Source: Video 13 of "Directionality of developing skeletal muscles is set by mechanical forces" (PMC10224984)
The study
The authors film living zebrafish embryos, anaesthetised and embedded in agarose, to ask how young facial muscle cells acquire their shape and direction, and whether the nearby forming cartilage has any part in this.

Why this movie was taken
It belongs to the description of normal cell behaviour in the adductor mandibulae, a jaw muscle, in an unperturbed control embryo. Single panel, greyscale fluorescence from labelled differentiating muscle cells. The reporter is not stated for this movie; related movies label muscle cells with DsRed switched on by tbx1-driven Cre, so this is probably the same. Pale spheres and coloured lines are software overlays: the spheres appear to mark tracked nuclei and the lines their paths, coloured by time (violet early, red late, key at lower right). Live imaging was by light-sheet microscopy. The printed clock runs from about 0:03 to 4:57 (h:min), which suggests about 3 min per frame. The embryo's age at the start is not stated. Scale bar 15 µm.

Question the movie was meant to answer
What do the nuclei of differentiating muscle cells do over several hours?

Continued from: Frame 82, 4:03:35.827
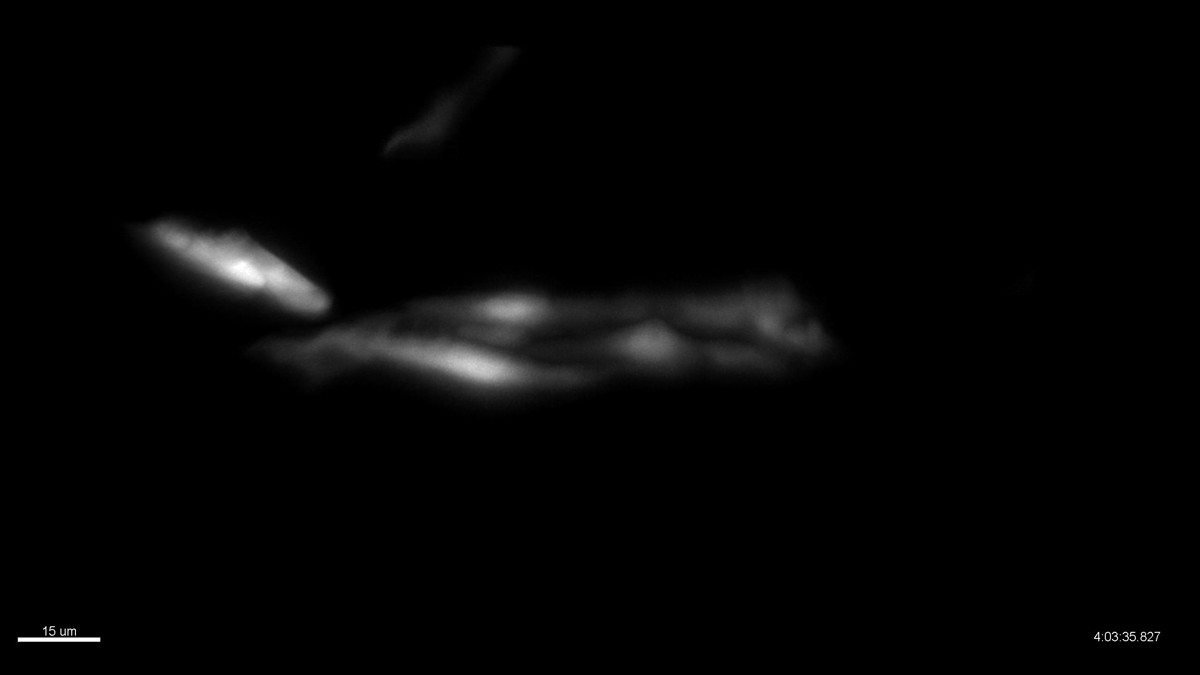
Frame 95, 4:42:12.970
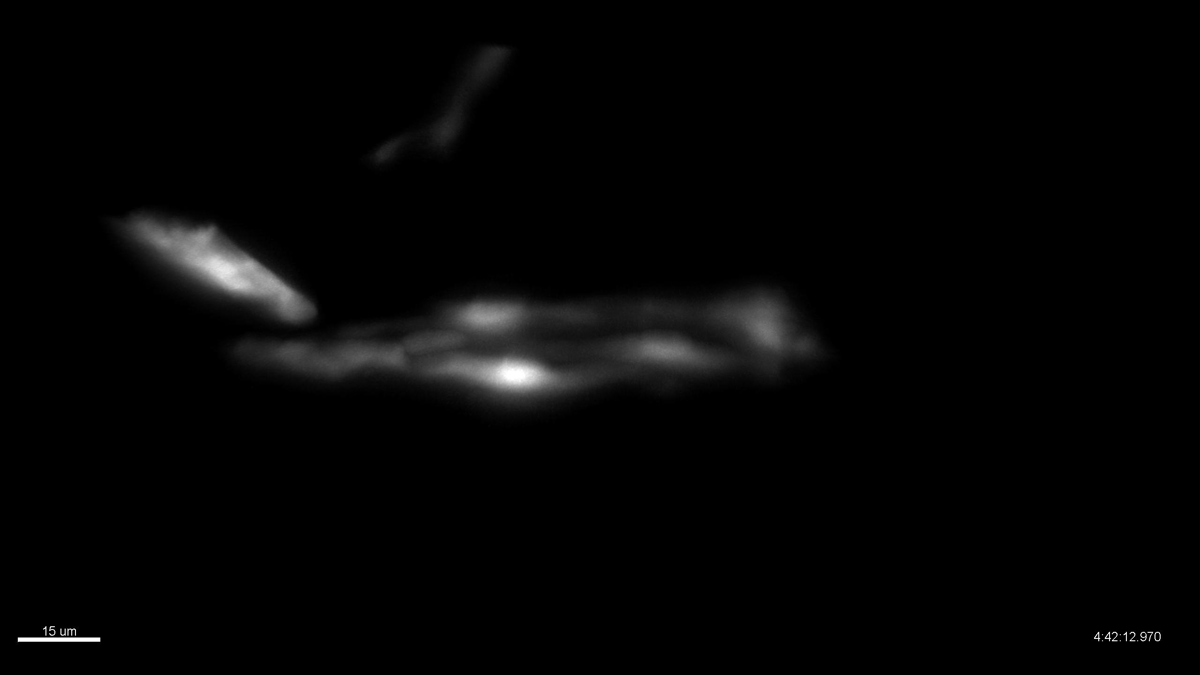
The lower muscle cell compacts again, though less fully than before, and its main mass, probably containing a nucleus, moves about 7 µm toward the far end, mostly by 4:24. The separate bright cell drifts 3 to 4 µm the opposite way, so this is real travel along the muscle axis. Meanwhile the faint lens-shaped body beside the upper swelling moves roughly 9 µm toward the near end, mainly after 4:15, and the upper swelling steps about 5 µm the same way just after 4:15. Neighbours thus pass each other while the bundle keeps its length, consistent with motor-driven nuclei or sliding cells.

A narrow dark boundary now divides the lower cell from the near-end process, appearing by about 4:10 to 4:15 and sharp by 4:24. The process is therefore probably a separate abutting cell, which corrects the earlier reading of continuity and further weakens the case for two nuclei separating within one cell.

The diamond-shaped swelling flattens along the axis, again out of step with its neighbour, while material at the bundle's far end gathers into a compact block. The separate bright cell shortens by about 3 µm and becomes blunter until 4:24, then tapers and lengthens again after 4:30, so its elongation is not monotonic. The outside cell bends as it keeps a fine process.

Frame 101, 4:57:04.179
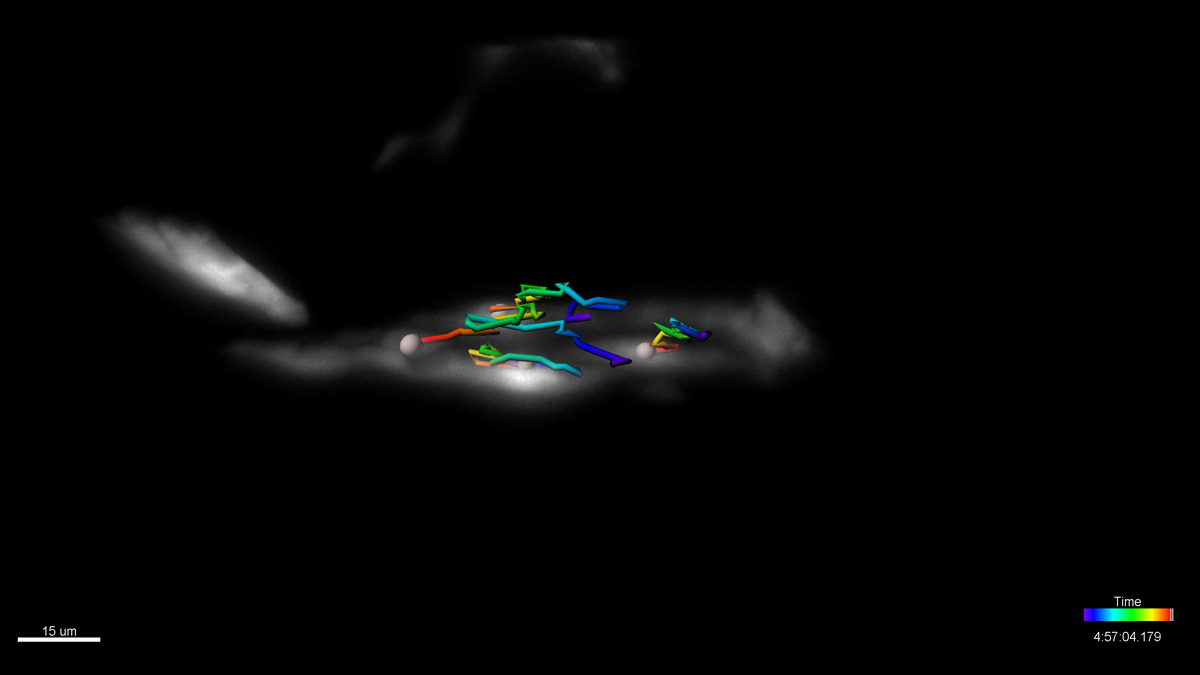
The muscle nuclei shuttle back and forth along the cells' long axis, and the tracks now make this explicit: four paths run mostly lengthwise, reversing repeatedly, without any display of nuclei merging or dividing. The longest path, about 40 µm net toward the near end, appears to join the early central swelling to the faint lens-shaped body. That body was therefore probably the same nucleus bypassing its upper neighbour. Nuclei also stay distinct in fused fibres, so the bypass neither proves nor excludes the fusion raised at 2:40. The upper nucleus nets about 17 µm and the farthest about 12 µm the same way. The lower nucleus ends within a few micrometres of where its swelling began, although the separate bright cell drifted about 31 µm over the movie. A common drift cannot give such different results; these nuclei moved individually.

In these last 15 minutes the lens-shaped body advances 3 to 4 µm toward the near end and now overlaps the dark boundary there, so it probably lies at another depth than that boundary. The upper and lower swellings hardly move, and drift is only 1 to 2 µm. Microtubule motors or sliding cells remain possible. Nuclei thus stay mobile in a muscle already aligned, so a settled nuclear position is not needed to keep its direction.

Beside the outside cell, an arched process appears by 4:51, brightens, then fades, probably a motile neighbour entering the volume. A faint body also becomes clearer beneath the bundle.

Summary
In this forming jaw muscle, differentiating cells are already polarised and aligned at 0:03, yet their cell bodies and probable nuclei stay mobile for five hours. From about 0:36 to 1:11 the lower cell's swelling travels roughly 11 µm toward mid-bundle, then turns back. By 1:47 neighbouring swellings have moved in opposite directions. At 2:40 two bodies overlap in an oblique bridge that suggested fusion; by 3:40 they have parted, so one probably slipped past the other, in separate cells or in a shared fibre. Throughout, the lower cell alternates between compact and spindle shapes, out of step with its neighbours.

Meanwhile the bundle keeps its orientation and lengthens from about 86 to 110 µm. Its near end advances by fine processes while its far end broadens after 3:43. Landmarks beyond its two ends also move apart, from about 124 to 142 µm by 3:40, so the region itself is probably stretching along the muscle axis. Another control movie of this study likewise shows the bundle lengthening and turning. Microtubule motors, known to move nuclei in other muscles (PMC3859928), could drive the nuclear traffic, but so could cells sliding past one another. The system therefore combines a stable, lengthening axis with restless contents. Fusion was never shown, nor excluded.

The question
The movie answers this partly. The nuclei travel mostly lengthwise, pause and reverse, each on its own schedule. The tracks at 4:57 show this best: the longest path covers about 40 µm net, the upper about 17 µm and the farthest about 12 µm, while the lower nucleus ends close to where it began. The longest and farthest paths begin about 14 µm apart and end about 42 µm apart, more than shared drift or a 15 to 30% stretch would give. The frames at 1:47, 2:40 and 4:03 show neighbours rearranging.

Three limits remain. No nuclear marker is described, so nuclei are inferred from swellings and tracks. Drift and stretching are included in the paths, and the first part of the lower track is hidden. Cell edges are mostly unresolved, so nuclear transport cannot be cleanly separated from cell sliding, although the lower cell's bulk moved while its far arm stayed in place.

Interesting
1. The separate bright cell turns steadily by about 33° between 0:03 and 4:57 and lengthens from about 28 to 36 µm while drifting about 31 µm; the bundle barely turns. The distant cell moved only about 6 to 7 µm before fading. The separate cell may be carried and pulled by local tissue stretching, perhaps by growing cartilage, or be migrating and reorienting individually. I am confident of the turn in projection, not of its cause. Tracking it in 3D against labelled cartilage and surrounding cells would help.

2. The lower cell is compact near 0:27, 1:26, 2:50, 3:40 and after 4:24, and spindle-shaped in between. The spacing is about 45 to 85 minutes, so the alternation is real but only loosely regular. Actomyosin contraction or nuclear squeezing could explain it, as could overlap with neighbours. Combined membrane, nuclear and myosin reporters, with mild myosin inhibition, would test it.

3. One nucleus apparently bypasses its upper neighbour around 2:20 to 3:40 without lasting merger. Myocytes may exchange places within an aligned bundle, or nuclei may pass inside a shared fibre. I am moderately sure of the bypass. Mosaic membrane colours with a nuclear marker would distinguish these, and nuclear-anchoring (LINC) mutants would test motor transport.

